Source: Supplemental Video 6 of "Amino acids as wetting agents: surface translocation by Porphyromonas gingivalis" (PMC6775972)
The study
The authors stab this anaerobic oral bacterium into soft (0.3%) agar in a small chamber slide and film it anaerobically at the interface between agar and coverslip, asking how it behaves when sandwiched between two surfaces.

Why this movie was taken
It is the antibiotic-treatment test. The text gives metronidazole at 40 µg/ml; the strain is presumably 381, without mutation, though the caption does not say so. Single panel, phase contrast, greyscale, no fluorescent marker. The regions in view are not labelled. The in-frame label reads "treated with antibiotic at 85 hrs", while the caption says about 85 hours after treatment, so the exact timing is unclear. Stated interval 15 ms, playback 29 frames/s, length 10 s. The printed clock (00:00:00:00 to 00:00:09:27) matches the playback length and is probably a video timecode, not experimental time. The small scale bar appears to read 10 µm. The exact medium is not stated.

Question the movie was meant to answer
What do the bacteria do after antibiotic treatment, and does anything in the field change or move during the recording?

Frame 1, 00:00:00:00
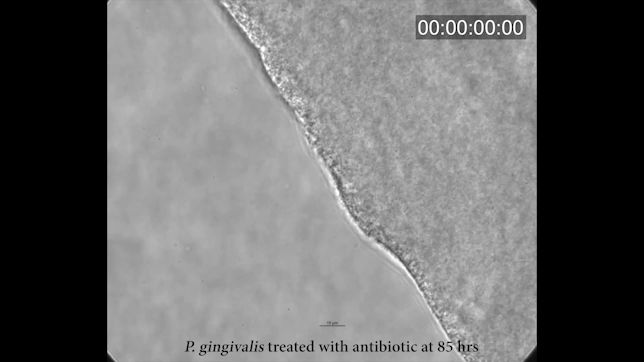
The granular side of the boundary is most likely a dense mass of *Porphyromonas gingivalis* grown from the stab, and the smooth side agar largely free of cells, though neither is labelled. This bacterium is a short, Gram-negative anaerobic rod that lives on peptides and heme. It has fimbriae but no flagella and is traditionally called non-motile, so the study asks whether confinement between agar and coverslip reveals surface spreading.

Metronidazole tests whether any spreading needs living cells. In other work, anaerobes reduce the drug's nitro group through low-potential electron carriers such as ferredoxin, and the reactive products damage DNA (PMC10968658). Dead cells can stay in place without lysing, and small ones can still jiggle by Brownian motion, so only directed displacement or an advancing edge would argue for activity. The recording covers ten seconds at most, too short to see division.

At this moment the population is a compact, continuous mass with a sharp, gently undulating margin. Fine grain near the scale of single cells is clearest along the rim; deeper in, overlapping cells probably blur into mottling. The smooth side holds only scattered specks, with no obvious groups of cells ahead of the margin. The mass has therefore not visibly broken down, but one frame cannot show viability or movement.

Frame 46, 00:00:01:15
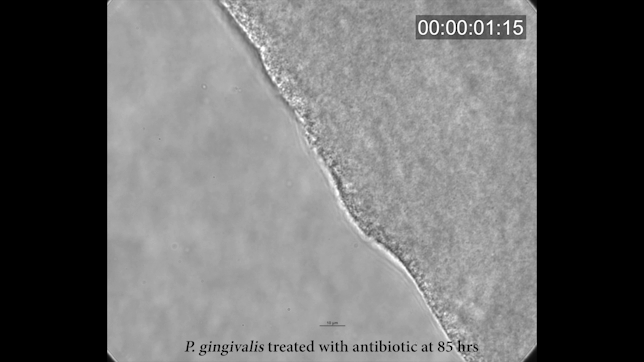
The treated mass holds its position: the undulations of its margin and the bright clusters of cells along the rim stay in place, and the mottling deeper inside keeps the same pattern. No group of cells streams along the rim or crosses it; the rim has shifted by less than 0.02 µm. Packed cells probably hold one another through fimbriae and extracellular matrix, so the mass can stay intact whether its cells are alive or dead.

The only clear change is in the smooth region, where a few faint specks sharpen, fade or shift by about 1 µm while others stay fixed. The changing ones are probably loose cells or debris jiggling thermally through focus, with no sustained direction.

Elapsed time is uncertain because each picture is held for about nine frames. The five refreshes so far span 0.08 s if each took 15 ms, or about 1.5 s if the printed clock is real. Gliding at about 1.7 µm/s, as in *Flavobacterium johnsoniae* (PMC8986121), would displace rim cells by at least 0.1 µm even on the shorter reading, so it is not happening here. Slow spreading could not show. The stillness fits drug-arrested activity but cannot prove death.

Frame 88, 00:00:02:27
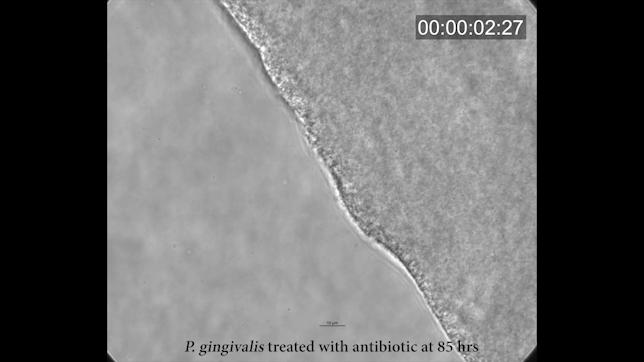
The treated *P. gingivalis* mass still shows no collective movement: its margin keeps every bend, the bright rim clusters stay put, and the coarse mottling deeper inside keeps its pattern. The flicker of its grain is hardly stronger than in the empty agar, so it is mainly image noise; the resolved cells or clusters are not visibly jostling.

Only loose particles ahead of the margin change. Two faint ones shift by nearly 2 µm and a small pair rearranges, while several dark specks stay fixed, perhaps because they are stuck to the coverslip or trapped in agar. In water, a bacterium-sized body can diffuse a micrometre or two in about a second, so these shifts need no living motor. They suggest some fluid space at the interface, in which case lack of fluid alone would not explain the still rim; adhesion and crowding probably do.

Only nine refreshes have now been sampled, 0.14 s at 15 ms each or about 2.9 s by the clock, so slow spreading remains untested.

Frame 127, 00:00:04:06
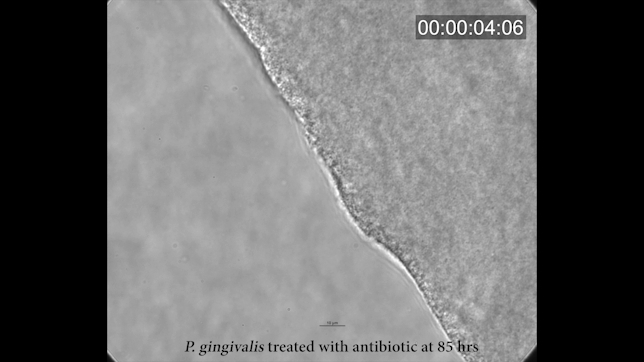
The treated *P. gingivalis* population is still static: no cells leave the rim or stream along it, and the margin neither advances nor retreats. Deeper inside, the same light and dark patches persist, with only fine grain flickering between pictures. The packed cells are therefore not visibly rearranging, nor is the mass thinning as it might during widespread lysis.

Loose particles ahead of the margin continue to wander. One well out in the agar shifts by about 3.4 µm. In the former group, one wandering body now lies against a fixed dark speck, so the two look like one, while its other companion has moved off by about 2 µm. A bright body close to the margin also shifts by about 2 µm, in roughly the opposite direction to the largest mover. This lack of a shared direction argues against uniform fluid flow and favours Brownian motion.

The largest shift took five refreshes. In 0.08 s, the 15 ms reading, it would be far too fast for a diffusing cell; over about 1.3 s by the clock it is large but possible. Loose cells would therefore suggest that more time has passed than 15 ms per picture. Slow spreading and cell viability remain unresolved.

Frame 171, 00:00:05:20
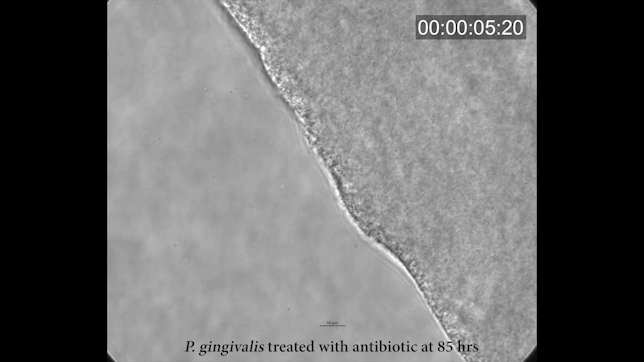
The treated *P. gingivalis* mass remains locked in place: its rim clusters, margin and deep mottling all hold, and the fine grain only flickers without a lasting shift. Eighteen refreshes have now passed with no burst of movement along the rim, so a brief pause between bursts is becoming a less likely explanation, though a longer pause remains possible.

Ahead of the margin, the wandering body that lay against a fixed dark speck has separated from it, leaving the two about 2.5 µm apart. It has shifted by nearly 2 µm and now appears sharper and darker, so it has probably also come into focus. Another particle beside it moves by a similar amount in a different direction, and a faint one closer to the rim shifts by 1–2 µm, while the dark specks stay fixed. Small loose bodies probably diffuse in depth as well as sideways, so a thin fluid layer still seems likely. None of this requires living cells.

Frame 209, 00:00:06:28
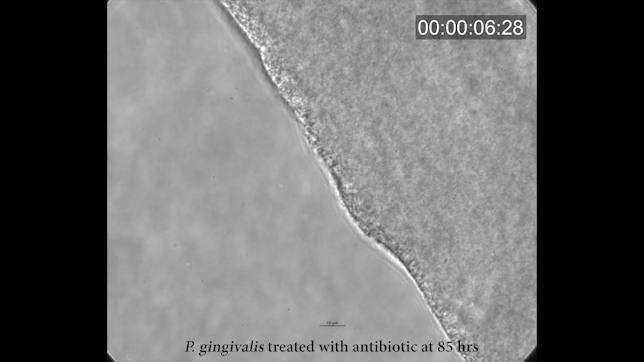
The treated *P. gingivalis* mass still does nothing collective: its rim clusters, margin and deep patches hold their places to within about 0.02 µm, and the grain inside only flickers. Even on the shortest reading of elapsed time, about 0.35 s, cells gliding at 1–2 µm/s would have travelled 0.3–0.7 µm; by the clock, about 7 s, they would have travelled 7–14 µm. No such displacement shows along the rim, which weighs further against rapid motility but leaves slower spreading untested.

Ahead of the margin, one loose particle brightens and then fades while staying within about 1 µm of its starting place. It is probably bobbing through focus, since a dying cell would not be expected to dim and recover this way so quickly. The wandering body moves another 2 µm or so from the fixed dark speck, and two particles farther out shift by about 2 and 3.5 µm in different directions, while another faint one moves by less than 1 µm. Such unequal, uncoordinated shifts still fit thermal motion, with some bodies perhaps held back by agar or the coverslip. They cannot tell living cells from dead ones.

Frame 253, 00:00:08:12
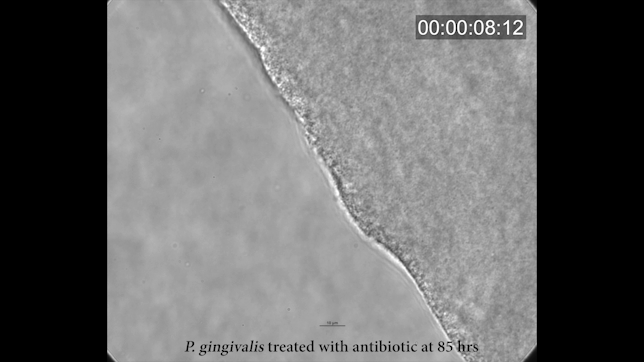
The treated *P. gingivalis* mass stays put, with margin, rim clusters and deep patches unchanged and only flicker in the fine grain. A steady rim shift of about 0.04 µm would be measurable over the 28 refreshes so far, and none is found. Collective movement faster than about 0.1 µm/s is therefore unlikely even if each picture took only 15 ms, and the limit falls to about 0.005 µm/s if the clock is real. Slower spreading could still escape notice.

Ahead of the margin, one faint dark particle shifts by about 2 µm and becomes a bright, ringed spot. Phase-contrast images can reverse this way as a small body changes depth, so it has probably drifted through focus rather than changed physiologically. The body wandering near the fixed speck shifts by about 2 µm, and a faint particle nearer the rim moves by 1–2 µm, again without a shared direction. Thermal motion in a thin fluid layer remains the simplest reading. The fixed specks may be dust on the optics, making them weak evidence for attached cells.

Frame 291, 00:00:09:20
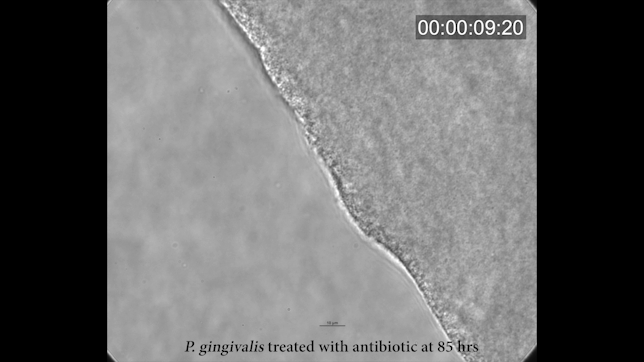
The treated *P. gingivalis* mass ends the recording as it began: cells along the rim stay in their clusters, the margin keeps its bends, and the patches deeper inside persist beneath a flickering grain. Over 32 refreshes, about 0.5 s at 15 ms each or 9.7 s by the clock, the rim has moved by no more than about 0.02 µm, and the whole field shares that shift. Its resolved grain keeps the same pattern to within about 0.1 µm, so neither collective gliding nor visible cell-by-cell jostling occurs.

Ahead of the margin, the bright, ringed particle barely moves and most other loose ones shift by about 1 µm, though one moves by about 2 µm. They show no sustained shared direction, as expected of thermal motion.

In the study's untreated movie at about 85 hours, refreshed at the same playback rate, cells jostle and change places from picture to picture. That contrast fits loss of activity after metronidazole. However, those untreated cells form a sparser layer at higher magnification, so adhesion, crowding and nutrient depletion also remain possible. Showing that the treated cells are dead needs a viability stain or regrowth test.

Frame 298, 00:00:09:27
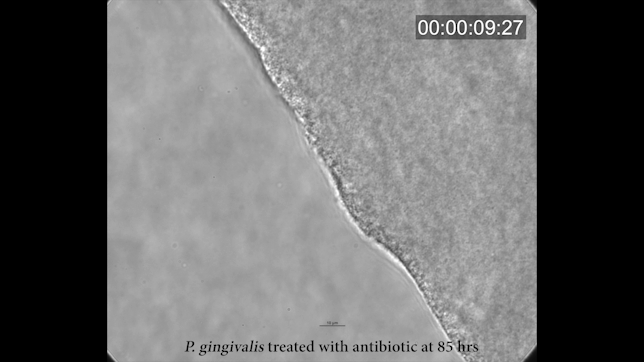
The treated *P. gingivalis* mass does not visibly change in these last few frames, which contain only one new picture. The rim clusters, margin and deeper patches all hold, and the grain among the deep cells changes no more than ordinary flicker. This adds almost nothing to the test for motility.

Ahead of the margin, two or three faint loose particles shift by about 1 µm or less in different directions, another becomes faintly visible nearer the rim, and the dark specks stay fixed. Steps of about 0.5–0.8 µm per new picture are typical of the loose particles throughout. If pictures are about 0.3 s apart, as the clock implies, that matches free diffusion of a body about 1 µm across in water; at 15 ms the same steps would need a far smaller body. The clock may therefore be closer to real time than 15 ms per picture, provided the particles are loose cells. Whether the packed cells are dead, or merely held still, remains open.

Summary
*Porphyromonas gingivalis* is an anaerobic rod without flagella, so any spreading between agar and coverslip would have to come from surface-based motility, growth or passive transport. In other anaerobes, reduced metronidazole damages DNA (PMC10968658) without necessarily breaking cells open, so dead cells could remain in place.

From clock 00:00:00:00 to 00:00:09:27, the presumed bacterial mass stays intact. Its rim clusters, margin and deeper patches keep their positions to within about 0.02 µm, and its grain flickers little more than the empty agar. No cells visibly stream along the rim or leave it. Adhesion and crowding probably help hold the mass together. Elapsed time is uncertain: there are only 34 different pictures, each held for about nine frames, so they span 0.5 s if each took 15 ms, or about 10 s if the clock is real.

Ahead of the margin, loose cells or debris wander. One lies against a fixed speck at 00:00:04:06 and has separated from it by 00:00:05:20, and another is bright and ringed again by 00:00:08:12, probably by drifting through focus. Their uncoordinated steps fit thermal motion in a thin fluid layer, and would suit free cell-sized bodies if the clock is real.

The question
After treatment, the population shows neither collective movement nor visible jostling of its resolved grain; only scattered particles ahead of it shift. The movie answers the question partly. Comparing 00:00:00:00, 00:00:05:20 and 00:00:09:27 shows the same margin and rim clusters, and comparing 00:00:02:27 with 00:00:08:12 shows the particle shifts. Sustained rim movement faster than about 0.1 µm/s is unlikely on either reading of the interval. In the study's untreated movie at about 85 hours, refreshed at the same playback rate, cells change places from picture to picture, so the contrast fits loss of activity. That layer is sparser and more magnified, and this same field was not shown before treatment, so the drug is not proven to be the cause. Spreading at micrometres per hour, movement of unresolved deep cells, and viability remain open.

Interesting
1. One faint particle well ahead of the margin moves about 6 µm, mostly one way, by 00:00:06:28 and then hovers nearby. Its path can be followed throughout, and its steps are not shared by its neighbours, which argues against uniform flow. A random walk with such steps would reach this far about one time in twenty-five, so chance is plausible. However, the fluorescent beads in the study's own control stay still, so free diffusion at this interface cannot be taken for granted, and an active cell is not excluded. Confidence is low. Killed cells and beads in the same field would separate these.

2. The mass remains dense after treatment of uncertain duration. Its cells may die without lysing, survive, or persist as matrix-held remains. I am fairly sure of the density, but not of the cause. Membrane-integrity stains, released-DNA assays and anaerobic regrowth would distinguish them.

3. The rim is coarser and more contrasted than the interior, and its texture varies along the margin. Cells there may be packed differently or in thinner layers, or the edge may simply refract light. Confidence in a biological difference is low. Confocal sections with DNA and matrix stains, compared with untreated rims, would test this.

